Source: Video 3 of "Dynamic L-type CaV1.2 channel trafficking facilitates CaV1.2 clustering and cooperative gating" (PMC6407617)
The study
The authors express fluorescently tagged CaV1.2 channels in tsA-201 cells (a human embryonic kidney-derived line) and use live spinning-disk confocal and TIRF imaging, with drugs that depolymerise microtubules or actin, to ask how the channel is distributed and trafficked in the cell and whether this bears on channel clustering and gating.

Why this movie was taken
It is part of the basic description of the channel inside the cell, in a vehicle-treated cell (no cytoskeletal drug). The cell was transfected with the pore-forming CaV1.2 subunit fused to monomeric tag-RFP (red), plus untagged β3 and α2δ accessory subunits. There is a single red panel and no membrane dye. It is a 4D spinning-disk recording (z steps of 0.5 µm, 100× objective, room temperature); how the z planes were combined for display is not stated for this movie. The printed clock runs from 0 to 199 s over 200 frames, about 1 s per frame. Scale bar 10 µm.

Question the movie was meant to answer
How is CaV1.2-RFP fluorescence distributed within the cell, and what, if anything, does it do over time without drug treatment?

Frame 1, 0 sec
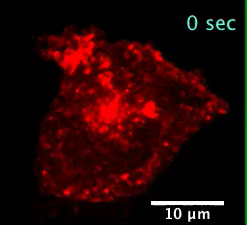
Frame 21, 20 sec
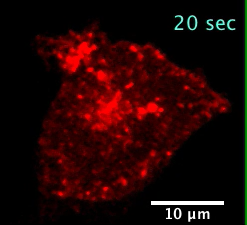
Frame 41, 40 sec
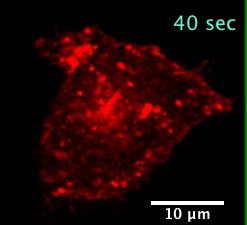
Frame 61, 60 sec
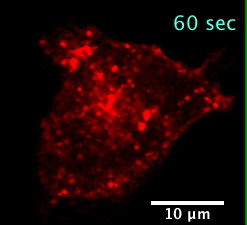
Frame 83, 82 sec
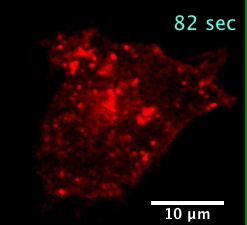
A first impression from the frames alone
Puncta parked at the margin for about two minutes disappear and leave a thin smooth rim. Seen in frames: one marginal CaV1.2-RFP punctum is found within about 1 µm of the same place in nearly every sampled frame from 0 to 125 s, with a second further along. By about 130-136 s neither is prominent, and the margin is a thin, even channel-bearing line through about 170 s. The notes do not describe this. Inference: these may be surface clusters or vesicles docked under the membrane that disperse, fuse, are internalised or leave. Loss of several together could also be an edge moving out of focus. Of all the puncta here, they are among the best candidates for a stable surface-associated pool.

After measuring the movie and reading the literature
Parked channel spot leaves cell edge nearly whole
In one cell, one of two bright spots of calcium channels that sat at the cell edge for about two minutes left within about a second, nearly whole, and moved about 3 µm into the cell, while the other faded slowly where it was; they did not vanish together.

The first reader saw two bright CaV1.2 spots at the upper margin for about two minutes, then a smooth rim, and asked whether they dispersed, fused, were internalised or left. In this one cell the two spots do not share a fate: one of two leaves inward, one of two fades.

What cannot be tested comes first. The movie has no membrane marker, no separate z planes and no cytoskeletal label, so contact with the membrane, endocytosis and the motor are inference.

Both spots are real and persistent. Each can be followed at the margin through frames 1-125 with no step above 0.55 µm. Both wander by more than a micrometre, and early on each has a companion bead, so unbroken identity is likely, not proven.

The left spot leaves. Its site holds a flux near 5,000 up to frame 126 and 1,673 in frame 127. In that frame an equally bright object is 1.65 µm inward, then further in during frames 128-130, for a net 3.4 µm. About 88% of its fluorescence remains and it is followed to frame 196. Bright objects rarely appear from nowhere here: four of 634 detections, two being this object. Wholesale fusion or loss of focus therefore fails for this spot. Against a perfectly whole departure, a small spot and a brief 1.5-SD brightening appear on the rim in frames 126-127; a fragment may stay. Speeds above 1 µm/s suggest a motor. In a nocodazole cell such jumps were absent (0 of 899 against 16 of 1,202), which agrees, but it is one cell each and the count is not confined to the margin.

The right spot keeps its share of cell fluorescence to about frame 100 and then sinks over 40-50 s, faster than the cell-wide decline. The adjoining rim brightens in one measurement and hardly in another; the local sum is steady to frame 135 and then falls. Slow release, dim carriers or an edge changing height would all look like this. Beads later reappear along the rim, so it does not stay smooth.

The source paper already reports the first spot's behaviour as a class. Fig. 2 and Videos 7 and 16 show structures that stay at the dye-marked membrane for minutes and then move in, and the supplement calls this kiss-and-stay before endocytosis. TRPM8 vesicles linger similarly, for seconds, and CaV1.2 surface turnover takes minutes in HL-1 cells.

This is a well-timed single example of known behaviour. The slow fade is the only loose end, and it is weak.

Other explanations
(a) P2 fused or dispersed wholly into the rim: about 3%; nearly all its flux is found inside. Partial release or a fragment left on the rim as it goes: about 20%, compatible with mostly intact departure; the brief rim rise and small spot in frames 126-127 are for it.
(b) P2 lost by focus or edge movement: about 3%; sharpness is flat and the spot is seen elsewhere.
(c) An unrelated vesicle appears as P2 disappears: about 5%; appearances are rare (4 of 634, two being this object).
(d) P2 is several objects exchanged during frames 1-125: about 15%; tracks are unbroken, but it wanders 1.4 µm and had a companion bead.
(e) P1: spreading into the rim about 35% (P1 plus flanks constant in frames 106-135; flank rise not robust, and other beads enter the window); edge or focus change about 35% (the bay reshapes nearby; no z planes); loss in small dim carriers about 20%; bleaching plus other causes about 10% (bleaching alone fails, as P1 fades faster than the cell mean after frame 100).
(f) Splice or repeated frames: under 2%.

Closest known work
Nearest: PMC6407617 (source, opened): same channel and cell type, same linger-then-move-in sequence with retained RFP (Fig. 2, Videos 7, 16). What differs and is left: a timed exit at 1 s sampling (most signal gone in one frame, about 3.4 µm in 4 s) for one punctum, and the different, slow fade of its neighbour. That is detail, not a new kind of event.
PMC2952625 (opened by passages): TRPM8 vesicles in HEK-293T/F-11 linger 2-8 s in domains 0.4-0.8 µm in radius, keep integrity, then hop; much shorter dwell, TIRF, another channel.
PMC6135870 (opened by passages): CaV1.2 in HL-1 cells internalised with a 7.5 min time constant, to Rab11a endosomes; a population measure of surface channels.
PMC8197997 (review, opened by passages): cites 9-10 min for CaV1.2 in tsA201; population value.
PMC11804677 and PMC3423385 were seen in searches, not opened.

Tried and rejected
Rim brightening when P2 leaves: no lasting rise, but a brief one of about 1.5 SD in frames 126-127 and a small rim spot, so partial release is not excluded. Rim brightening beside P1: clear with a fixed curve, weak with an edge-following window, not claimed. Marginal dwell in nocodazole: the edge mask gave 1 seed in Video 8 against 46 here, so discarded. In this cell only 28% of marginal seeds persist 60 s or more (median 37.5 s) by that strict tracker, so two-minute parking is not shown to be typical. Automatic tracks of P2 after frame 126 lock on to rim texture and are not used. Global defocus at 126-136 rejected. Not done: a count of all departures from the margin.

